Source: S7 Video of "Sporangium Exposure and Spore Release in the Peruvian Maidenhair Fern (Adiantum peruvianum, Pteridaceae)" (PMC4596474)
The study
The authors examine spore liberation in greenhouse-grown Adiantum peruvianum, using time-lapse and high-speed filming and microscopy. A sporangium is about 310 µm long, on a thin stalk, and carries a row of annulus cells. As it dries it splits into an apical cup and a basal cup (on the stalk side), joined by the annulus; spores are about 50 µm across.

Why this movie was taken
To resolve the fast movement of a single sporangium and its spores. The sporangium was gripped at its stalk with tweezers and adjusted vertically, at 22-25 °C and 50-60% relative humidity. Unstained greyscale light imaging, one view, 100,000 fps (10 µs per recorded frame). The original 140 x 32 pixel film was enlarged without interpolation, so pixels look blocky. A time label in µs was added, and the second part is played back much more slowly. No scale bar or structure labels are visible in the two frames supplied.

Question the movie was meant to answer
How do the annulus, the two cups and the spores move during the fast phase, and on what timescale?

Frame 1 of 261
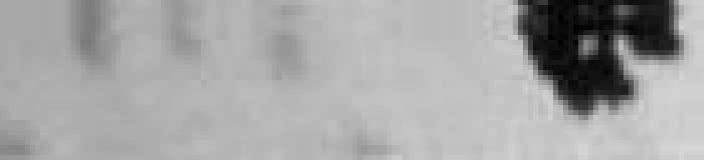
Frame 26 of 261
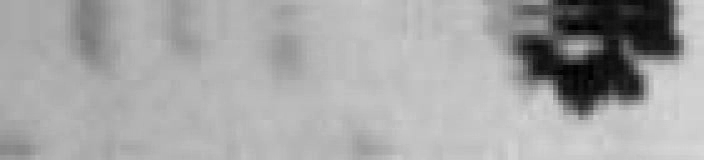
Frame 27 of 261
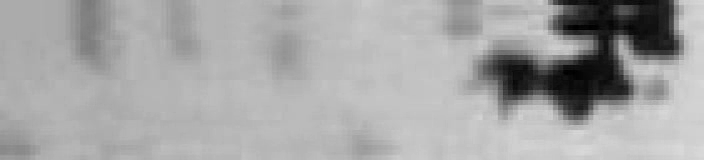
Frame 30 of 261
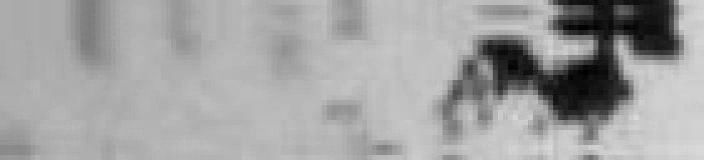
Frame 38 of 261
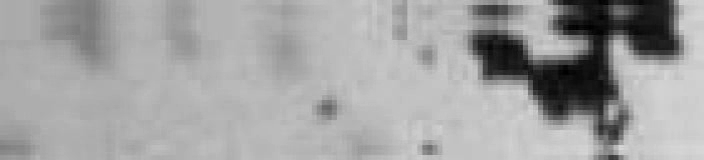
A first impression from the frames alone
The fastest pale bodies behave like full-mass spores, so launch near 8-12 m/s may be real. Seen: the upper pale body covers nearly the same distance each 10 µs step from 20 to about 130 µs without clear slowing, and a lower one is at least as fast. Both are paler and longer along their path than the slow, sharp spores, as expected if a spore-sized body moves during a short exposure. Established: a thin wall scrap has much less mass per area than a spore and should lose speed visibly in air over this distance, while a spore about 50 µm across should lose only a few percent. Inference: this argues against the light-scrap explanation in note 16, so the speed may really exceed the published value for this species quoted in the notes. Scale is the main weakness, since spores are the ruler.

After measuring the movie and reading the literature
Fern spores launched faster than the paper reports
In two of four measured films of this maidenhair fern, five tracked bodies that behave like whole spores fly at roughly 7 to 16 metres per second, depending on the scale used, although the paper gives 5 metres per second as the fastest spore it tracked.

Not tested first: no graticule image, exposure time, raw table or landed bodies were available, so metres per second rest on printed scale bars and spore size. Two of the three comparison films with measured speeds do not show the effect.

When the annulus snaps in S7, two pale bodies fly ahead of the apical cup from 20-40 us, before the paper's stated emergence at 40 us. The upper moves 7.28 +- 0.02 px per 10 us and loses about 4 +- 1.5 % of its speed in 100 us; the lower moves about 8.8 px per frame. The observation is confirmed, with one correction: the upper body's height is an edge-row artefact.

Are they spores? A 50 um sphere should lose 3.9 % in 100 us at 13 m/s, a 5 um flake 18 %. The slow dark spore in the same film loses speed at the same rate, a comparison that needs no scale. Blur suits one shared exposure, and darkness fits one spore within a factor of two. This covers one of the two fast bodies for slowing; a flake 20 um thick would also pass. Identity is inference.

Is the speed real? The Fig 7B bar gives 13 and about 16 m/s, sporangium span 11.5 and 14, and uncorrected spore width at least 7.6 and 9. None reaches the 2-5 m/s that would refute it.

In S11, 3 of 4 tracked bodies move at 11.0-14.9 m/s by the Fig 7C bar. Spore width there suggests these may be 1.3-2 fold too high. Relaxation times match 50 um spores at those speeds, but with 40 um spores, nearer the widths measured in S10, the leader's 2.47 ms would fit 5-6 m/s. Drag therefore supports spore-like mass and the stated frame rate, not an exact speed. In S9 and S10, 0 of 2 leading spores exceed 5 m/s, agreeing with the paper.

The paper reports 2.4 +- 1 m/s and at most 5.0 m/s, with annulus top speed 6.9 m/s. Its Fig 7C, read with its bar and times, implies about 12 m/s. The passages read do not say whether S7 or S11 were measured. So the fast spores are pictured, not reported.

For ferns this is not new: the opened review PMC9039801 lists 10 m/s for Polypodium aureum. What remains is a probable (about 80 %) exceedance of this species' published maximum in two sporangia. Why these two are faster, and how the cup gives that speed, is untested. The original films with graticule images and the raw table would decide it.

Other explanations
Thin wall or lip scraps thrown fast (about 5-8 %): for it, paleness. Against it, 2-10 um flakes should lose 9-39 % per 100 us and about 4 % is seen in the one body tested. A dense flake about 20 um thick (5 % loss) is not excluded by drag. The S10 fragment is large, dark, tumbling and slow.
Scale error, true speed at or below 5 m/s (about 15-20 %): for it, S11 spores look too large by the bar (101 x 67 um), S9 and S10 are slow, and 40 um spores would make the S11 drag fit about 5-6 m/s. Against it, S7 would need about 6.9 um/px, making slow spores only 22-28 um wide (published 50 +- 4 um) and the opened sporangium about 210 um across (closed: 310 um long). Drag in S7 cannot decide (2.6 against 3.9 %).
Frame rate overstated (about 5 %): a gross error is contradicted by S11 drag times; S7 itself is too short to test, and a modest error is not excluded.
Out-of-focus or nearer bodies (about 3 %): may add paleness; cannot plausibly double magnification (inference).
Spore clumps (about 5 %): should be darker; S7 darkness is near one spore, within a factor of two.
Edge or compression artefact (under 1 %): explains the upper body's height, not 11 frames of steady motion nor the lower body's main flight.

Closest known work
Nearest opened: PMC4596474 (source): same films and species, at most 5.0 m/s in text, faster motion only pictured.
PMC9039801 (opened): review listing Polypodium aureum spores at 10 m/s (Noblin 2012; Llorens 2016). Same mechanism and similar speed, different species.
Left as new: a measured estimate above 5 m/s for this species from its own films.
Llorens et al. 2016, 'The fern cavitation catapult': not opened (wrong id requested; a check returned an unrelated paper), so its contents are unchecked.
PMC2528943: not opened, abstract only; fungi.
Five searches showed no correction or remeasurement; absence there is weak evidence.

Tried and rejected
Light-scrap explanation for the upper body: disfavoured by measured slowing.
20,000 fps mislabelled as 100,000 fps in S11: disfavoured by drag times.
Vertical length of the upper body as shape evidence: rejected, repeated edge rows.
Integrated darkness as a mass measure: too noisy, one slow spore varies more than twofold.
Drag as a speed or scale measure: not decisive. 40 um against 50 um spores shifts the answer, and S7 is too short.
Lower-body deceleration: not fitted; steps too scattered and bodies touch.
Spore width as scale in S11: 101 x 67 um by the bar, so leader speed may be 1.3-2 fold lower (about 7-11 m/s). The S11 leader also drifts sideways and fits worst (residual 6.5 um), and may be two merged bodies.
S11 slow spore: 5.77 ms, longer than predicted 5.1 ms. S7 slow spore: about 2.8 ms, shorter than the roughly 3.6 ms expected at 5-6 m/s for 50 um.
Cup-tip speed in S7: edges jump about 6-8 px between frames 26 and 27, too blurred to use. The published annulus top speed (6.9 m/s) is lower than most speeds found here and so speaks against them.
A right-moving body (5.3 px in one step) was not used.

